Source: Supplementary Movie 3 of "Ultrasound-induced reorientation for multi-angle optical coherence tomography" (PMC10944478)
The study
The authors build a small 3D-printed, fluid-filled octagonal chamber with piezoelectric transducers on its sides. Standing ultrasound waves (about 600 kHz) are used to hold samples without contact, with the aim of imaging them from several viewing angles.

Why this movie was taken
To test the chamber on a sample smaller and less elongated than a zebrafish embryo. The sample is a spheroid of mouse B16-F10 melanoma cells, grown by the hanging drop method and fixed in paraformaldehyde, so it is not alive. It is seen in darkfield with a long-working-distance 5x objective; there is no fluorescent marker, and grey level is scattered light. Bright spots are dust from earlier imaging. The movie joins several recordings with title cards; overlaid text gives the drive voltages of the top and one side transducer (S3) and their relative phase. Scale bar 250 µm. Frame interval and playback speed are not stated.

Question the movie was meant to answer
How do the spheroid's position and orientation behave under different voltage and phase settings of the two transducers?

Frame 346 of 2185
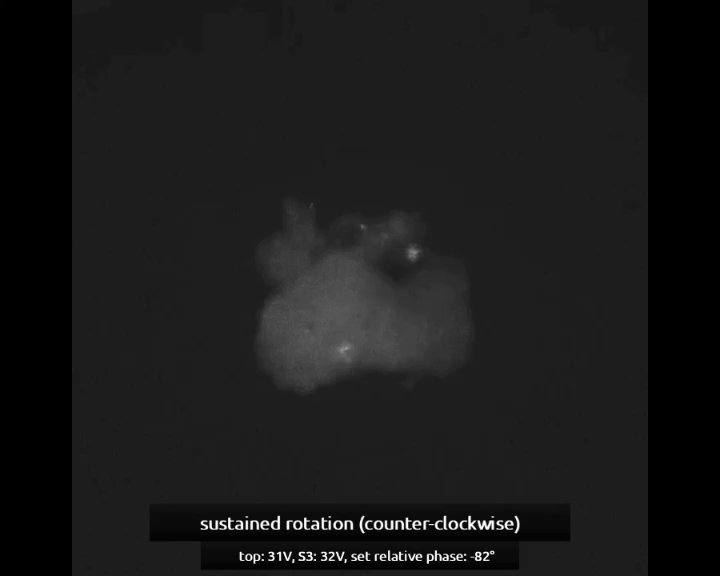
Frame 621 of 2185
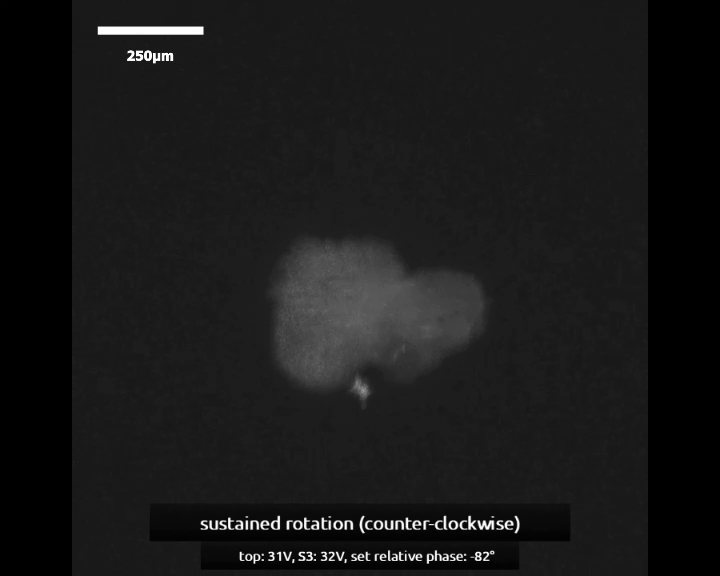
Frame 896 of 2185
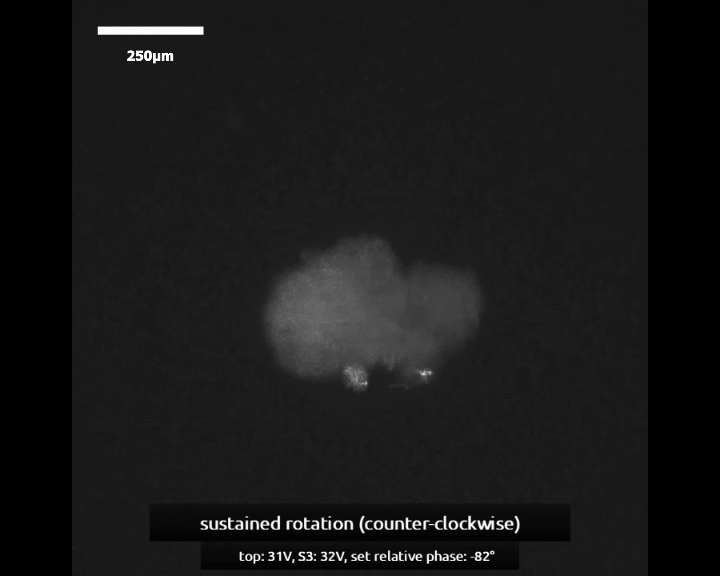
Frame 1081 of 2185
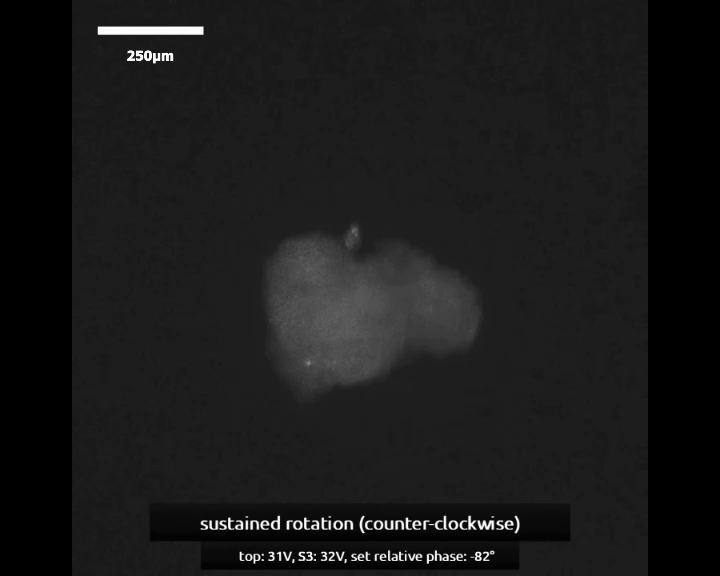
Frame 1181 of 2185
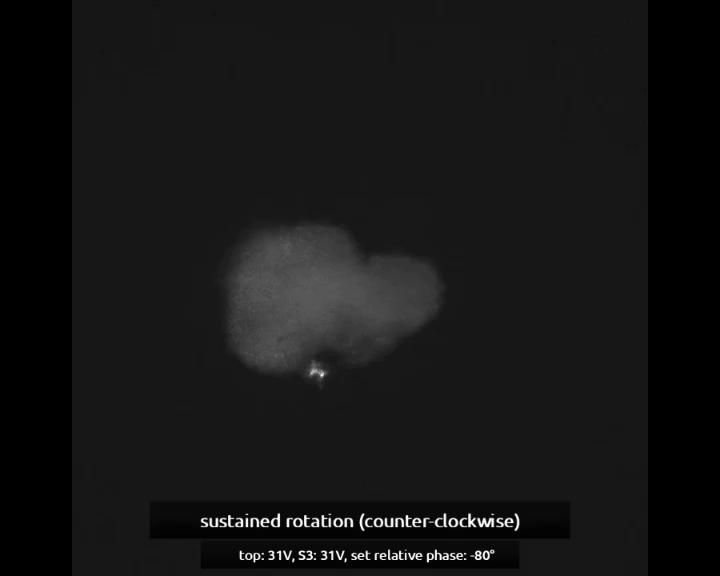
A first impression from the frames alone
The clockwise turn stalls and creeps in the arc where the counter-clockwise turn was fastest, as if one fixed angular landscape were crossed in both directions. Seen: in the counter-clockwise run the waist dust crosses the near face quickly (346 to 373, and 621 to 684), then slows at the upper edge and behind the body. My rough projected readings are almost 2 degrees per frame in the fast arc and about 1 in the slow part. After the phase flip, the clockwise body stops with the blurred dust near the middle of the near face (1616 to 1865), inside the former fast arc. After the S3 cut it creeps there (1927 to 2051), then moves quickly. The arc between the poses resembling 896 and 808 took about 88 frames counter-clockwise but at most about 63 clockwise (2113 to 2176). Inference: an angle-dependent torque that does not change sign with phase adds to a steady torque that does, so what speeds one direction brakes the other. A pure sign flip would probably still have left slow turning there, so the steady torque must also have weakened or the locking torque grown. The notes treat the uneven pace and the stop separately; this links them and makes the stall angle predictable from the forward speed profile.

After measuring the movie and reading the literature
One spin's fast arc stalls the reverse spin
In one fixed tumour-cell clump spun by ultrasound, the angles passed fastest in one direction included those where the reversed spin later stalled and crept, roughly as expected if a reversing steady twist is added to an orientation-dependent pull that mostly does not reverse.

The fairest control is weak, so it comes first. The second recording has a partial counter-clockwise pass at the same set voltages as the first part of the clockwise run. Its profile opposes the clockwise one only moderately (r = -0.51; 13 of 19 ten-degree bins opposite), and the additive prediction from it (rms 0.65 deg/frame) is worse than a constant (0.55). An exactly fixed landscape is therefore not shown.

What is seen is firmer. The spheroid is fixed, so each pose can be recognised again. Silhouette matching followed it through forward turning, reversal, stall and release. Three dust grains circling one axis converted pose to angle. In the first recording it averages 1.30 deg/frame, rushes at about 2.4 near angle 0, again at 1.4 near 180, and is slow at 65-105 and 275-295. Two cycles agree (r = 0.96). Clockwise it is fastest near 85, slow near 150, and stalls at 20 falling to 13 degrees. Only 2 of 36 bins were faster than the stall bin in the first recording, and 5 of 23 in the second. After the S3 cut it creeps through the rest of the fast arc. The stall is real video; frozen padding occurs only at clip ends. The first reader's 88 versus 63 frame comparison fails because the clip ends before that pose.

Against the first recording, forward and reverse speeds are anti-correlated (r = -0.81; 28 of 36 bins opposite; -0.71 to -0.85 under six calibrations), falling to -0.49 without the main arc. Subtracting twice the mean predicts the clockwise curve better than a constant or a sign flip (0.40, 0.51, 0.98) and leaves a crawl of about 0.2 deg/frame at the stall.

The best account is a reversing steady torque plus an orientation torque largely, not exactly, retained after the flip. The cause is inferred: drag is assumed even, and no torque was measured. There is 1 spheroid, 1 stall and about one clockwise turn at two voltages; no other movie tests it.

The source names both torques and says restoring torque easily dominates here, and invokes gravity for zebrafish yolk. Its figures that I opened show no speed against angle. An optical paper has the same torque balance. What is left is a quantified case of a known mechanism, with a possible once-per-turn term that tilting the chamber would test.

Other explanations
1. Pure reversal, the same angles slow in both directions: disfavoured by the negative correlation in every comparison made (-0.38 to -0.85). 0.02.
2. The flip and drift made a substantially different landscape, so the stall angle agrees partly by chance: 0.18. For: source says the pressure landscape changed, the body translates at 1401-1440, same-recording prediction is worse than a constant, and with 1 stall a broad fast arc can coincide by chance. Against: first-recording harmonics match in size and approximate direction.
3. Orientation-dependent drag alone: would scale both speeds alike, giving positive correlation. 0.02; a minor contribution is untested.
4. Artefact (freeze frames, projection, pose error): opposed by the freeze test, mirror constraint and refits. 0.03.
5. Gravity alone as the orientation torque: would give only a one-fold term, but the fitted two-fold term is larger. Included in the low remainder.

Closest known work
Nearest: PMC10944478 (opened, source): same event and same two torques in words; the angle-resolved comparison is not there.
PMC5013277 (opened): optically trapped chiral birefringent particles; spinning plus aligning torque, rotation when spinning exceeds aligning. Same balance; it is optical and fits mean frequency against ellipticity, not speed against angle in two directions.
PMC8291453 (opened): equal and opposite acoustic spin torque for the two spin signs; a hung probe, not free turning.
PMC7892888 (opened): zebrafish turned by vortex streaming, stating constant angular velocity; a contrast.
The source's ref. 17 (Lab Chip 2021) was not found in search and is unread; it may contain this analysis.
Left as new: the measured angular speed profiles and stall position for 1 spheroid.

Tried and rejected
Same-recording CCW pass as control: weaker (-0.51), prediction worse than a constant; counts against a strictly fixed landscape. Excluding the 320-40 deg arc: -0.49, so much of the correlation comes from the main arc; excluding the stationary part of the stall (frames after 1600) leaves -0.73 on 18 CW bins. Circular-shift null: the observed -0.81 is matched by neighbouring shifts (-0.82), next minimum -0.61 half a turn away; with smooth curves this is modest evidence. Dust projection alone: replaced by whole-silhouette matching. Reader's 896-808 timing: rejected. Reader's single fast arc: incomplete. Stall as a still: rejected. Reader's view that steady torque weakened or locking torque grew: plausible, not separable here, and only a small change is needed. Predictability of the stall angle: works from the first recording, fails as a full-curve prediction from the second.

